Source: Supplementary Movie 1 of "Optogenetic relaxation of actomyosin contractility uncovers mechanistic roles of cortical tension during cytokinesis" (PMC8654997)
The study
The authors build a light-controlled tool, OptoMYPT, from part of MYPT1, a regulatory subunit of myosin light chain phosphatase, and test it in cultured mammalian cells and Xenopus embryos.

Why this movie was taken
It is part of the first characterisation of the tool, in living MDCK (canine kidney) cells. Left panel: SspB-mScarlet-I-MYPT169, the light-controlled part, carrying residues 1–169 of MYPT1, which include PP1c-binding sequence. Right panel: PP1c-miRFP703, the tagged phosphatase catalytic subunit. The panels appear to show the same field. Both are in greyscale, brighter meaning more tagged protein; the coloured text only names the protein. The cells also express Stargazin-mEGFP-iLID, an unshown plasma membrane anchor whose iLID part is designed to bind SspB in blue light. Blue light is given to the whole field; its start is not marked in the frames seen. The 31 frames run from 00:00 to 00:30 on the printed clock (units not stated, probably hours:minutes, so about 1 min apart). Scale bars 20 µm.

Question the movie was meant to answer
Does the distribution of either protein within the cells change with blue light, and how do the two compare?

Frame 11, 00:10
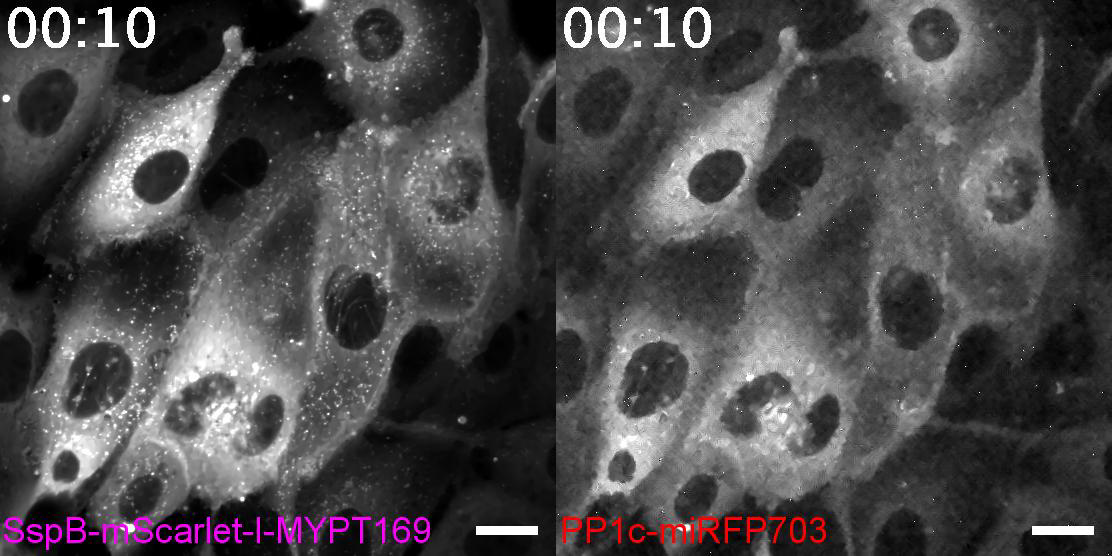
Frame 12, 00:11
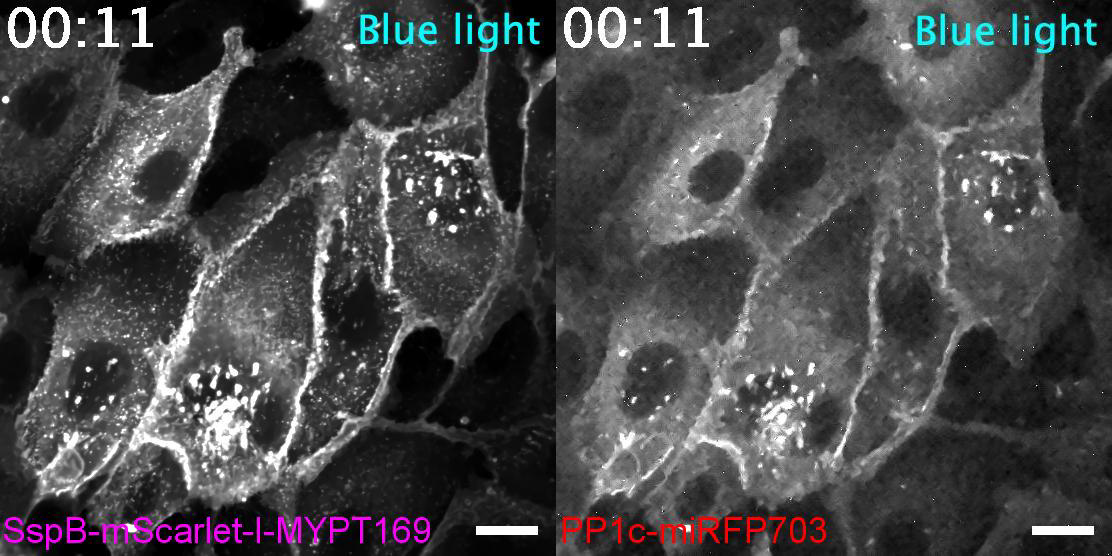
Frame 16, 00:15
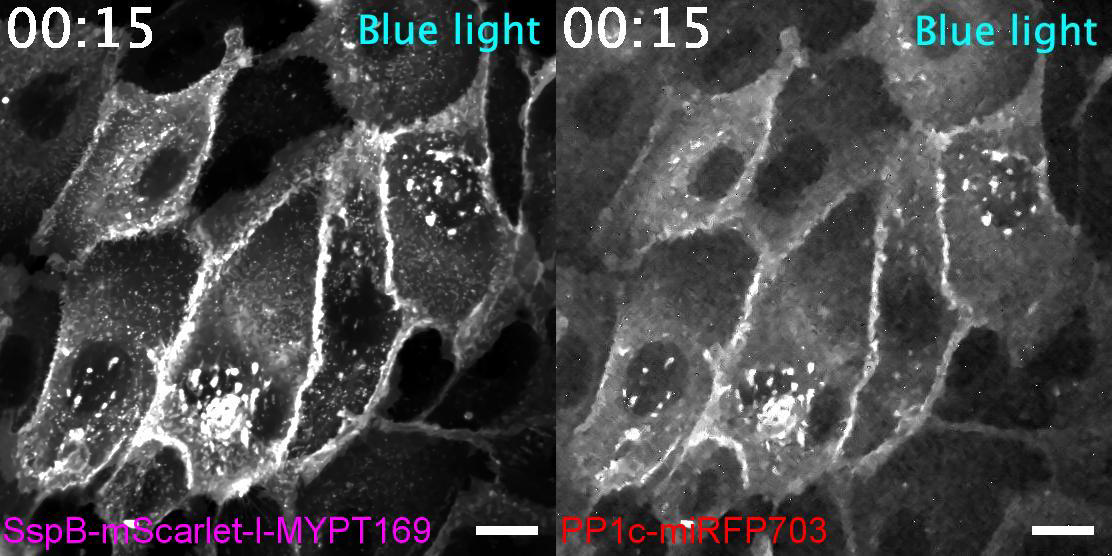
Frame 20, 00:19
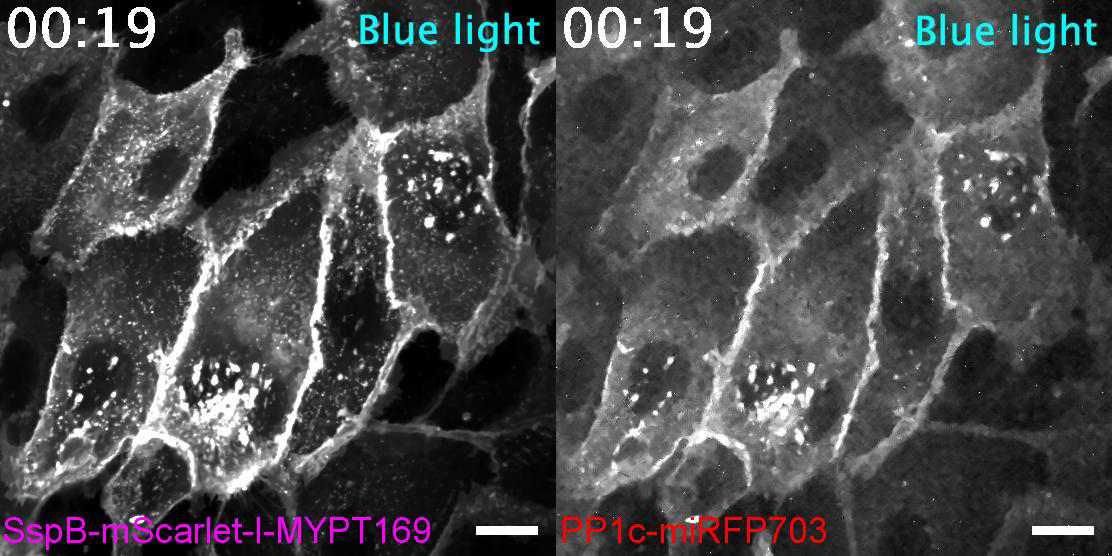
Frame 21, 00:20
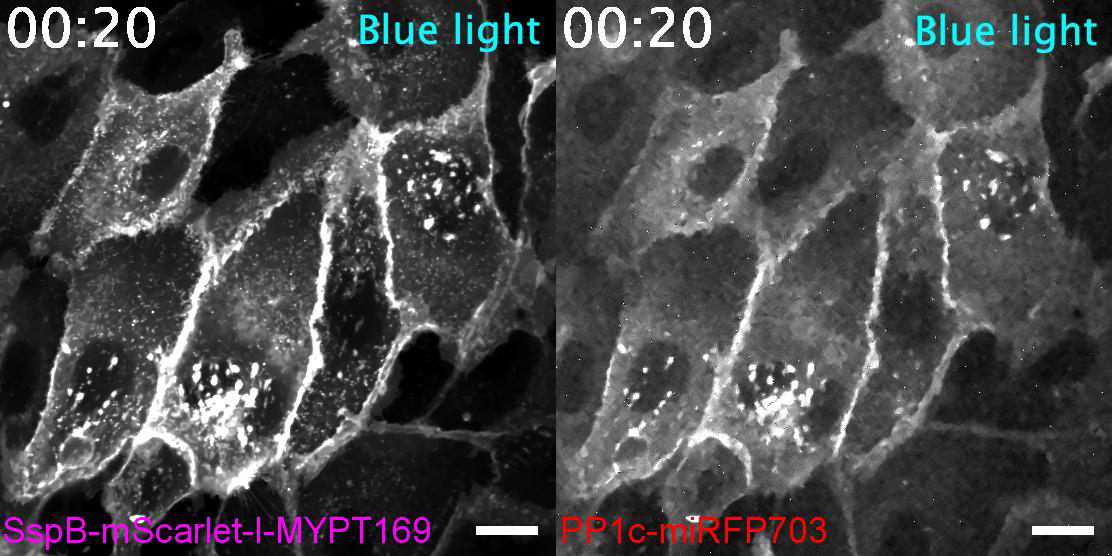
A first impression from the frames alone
Light also delivers phosphatase to large internal bodies, not only to the cell surface. Seen: within one frame of light, bodies that were faint in the dark become among the brightest structures in the MYPT169 panel, and PP1c marks the same bodies. Both return to near their earlier strength after light. Inference: these membranes carry Stargazin anchor with iLID facing the cytosol, so part of the tool and its PP1c is placed away from the cortex. This would matter for interpreting the tool, because PP1c has many substrates and some tool protein is diverted from cortical myosin. Folded surface membrane or deep ruffles above the nucleus could look the same.

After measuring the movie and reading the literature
Light tool also lights up bodies near nuclei
In all three cells measured in one movie, blue light made the tool and its tagged phosphatase collect not only at cell borders but also on bright bodies around or over the nuclei; other data in the paper suggest these carry the tool's own membrane anchor, but whether they lie inside the cell or are folds of its surface is not shown.

What the claim still needs comes first. The anchor was not imaged in this movie, and no z-stack, surface dye or organelle marker was found in what I opened. So "internal bodies" and "phosphatase diverted from cortical myosin" are untested, and I have no calls left to search further.

Seen: OptoMYPT should bring a phosphatase to the cell surface in blue light. It does, but in 3 of 3 cells named by the first reader, tool and phosphatase also gather on bright bodies around or over the nuclei. Local contrast rises 1.9-3.6 fold in MYPT169 and 1.5-2.8 fold in PP1c within one frame, and is near the dark level by the second frame without the light label. These cells were chosen for the effect, so this is not a rate across cells. The paired-nuclei cell is saturated, the cytoplasm empties at the same time, and my intended negative box also rose because it includes neighbours' edges. A small focus change is possible: nuclei look less crisp under light, with mixed measurements. It cannot be the whole cause, since bodies stay bright at frame 22 with crisp nuclei.

Inferred: the bodies carry the anchor (0.85). Supplementary Fig. 1c shows matching anchor and tool spots for MYPT169 and MYPT296 after light, and anchor spots in the dark. Movie 4 shows anchor on bodies from its first frame. Against this, endogenous PP1c is clear on them only for MYPT296, the SspB-only control lacks clear tool bodies, and Movie 4's uninduced side has some leaky MYPT169.

Where they lie is open. In one Movie 2 cell, 19 of the 25 brightest tool spots lie in the top tenth of Lifeact, which suits actin-rich surface folds. But that correlation was already 0.42-0.45 before light, the control cell rises too, though less, and endosomes can carry actin. A cluster seen between the paired nuclei in the dark suits internal membrane.

Tool spots stand out on light in 2 of 5 other movies, one cell each; 2 show no clear counterpart; 1 shows only the anchor. None shows PP1c.

The nearest paper opened is the source: Fig. 1d prints this field with the bodies, while the passages found mention only the plasma membrane. What remains new is a time course in three cells and a caution about the tool. Imaging the anchor in depth with a surface-only dye would decide it.

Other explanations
1. Focus shift as the sole cause: about 0.06. For: nuclei look less crisp in frames 12-21; one box's PP1c edge strength drops 4.50 to 3.34 at frame 12. Against: bodies still bright at frame 22 with crisp nuclei, then fading; another box's edge strength rose. It may add to the change.
2. Light-induced MYPT/PP1c aggregates without membrane: about 0.05. For: the paper reports light-dependent puncta with CRY2-MYPT38, and bodies are prominent with MYPT constructs, not the SspB-only control. Against: the anchor marks matching bodies in Supp. Fig. 1c and occurs as spots in the dark and in controls.
3. mScarlet bleed-through into the PP1c panel: about 0.02. Against: in Fig. 1d control cells SspB-mScarlet-I moves to junctions but PP1c does not. Not tested in MYPT169 cells.
4. Cytoplasm clearing only: about 0.02. Against: raw brightness rises in the opposite cell, 155 to 251. In the paired-nuclei cell this cannot be tested (saturated).
5. Display autoscaling: under 0.01. Mean PP1c is 79.8 then 79.7 across onset.

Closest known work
Nearest paper opened: PMC8654997, the source itself (passages and figures). Same: the same field and bodies are printed in Fig. 1d, and anchor/tool spots in Supp. Fig. 1c. Different: they are not named or measured in the passages found. What is left as new is only the measurement of their time course in 3 cells and the question of where they are.
Not opened, search results only: PMC10393062 (Opto-RhoGEFs, iLID recruitment tool; a reading attempt was refused as calls had run out) and PMC10054466 (optogenetic myosin phosphatase in Ciona). I cannot say whether either reports recruitment away from the plasma membrane. Five searches on this point gave no direct match among titles and openings. That overexpressed transmembrane anchors also mark other membranes is established knowledge, not cited.

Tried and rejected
Sharpness test for focus change: mixed, because junctions and cytoplasmic contrast fell inside the boxes. First body-measurement script returned nothing; a check replaced it, but its per-body table was cut off and is not used. The weak-cell box meant as a negative also rose and is not a clean negative. Movie 4 peak counts include fine surface grain and did not rise with light. The share of tool on bodies versus junctions was not estimated, because of saturation.

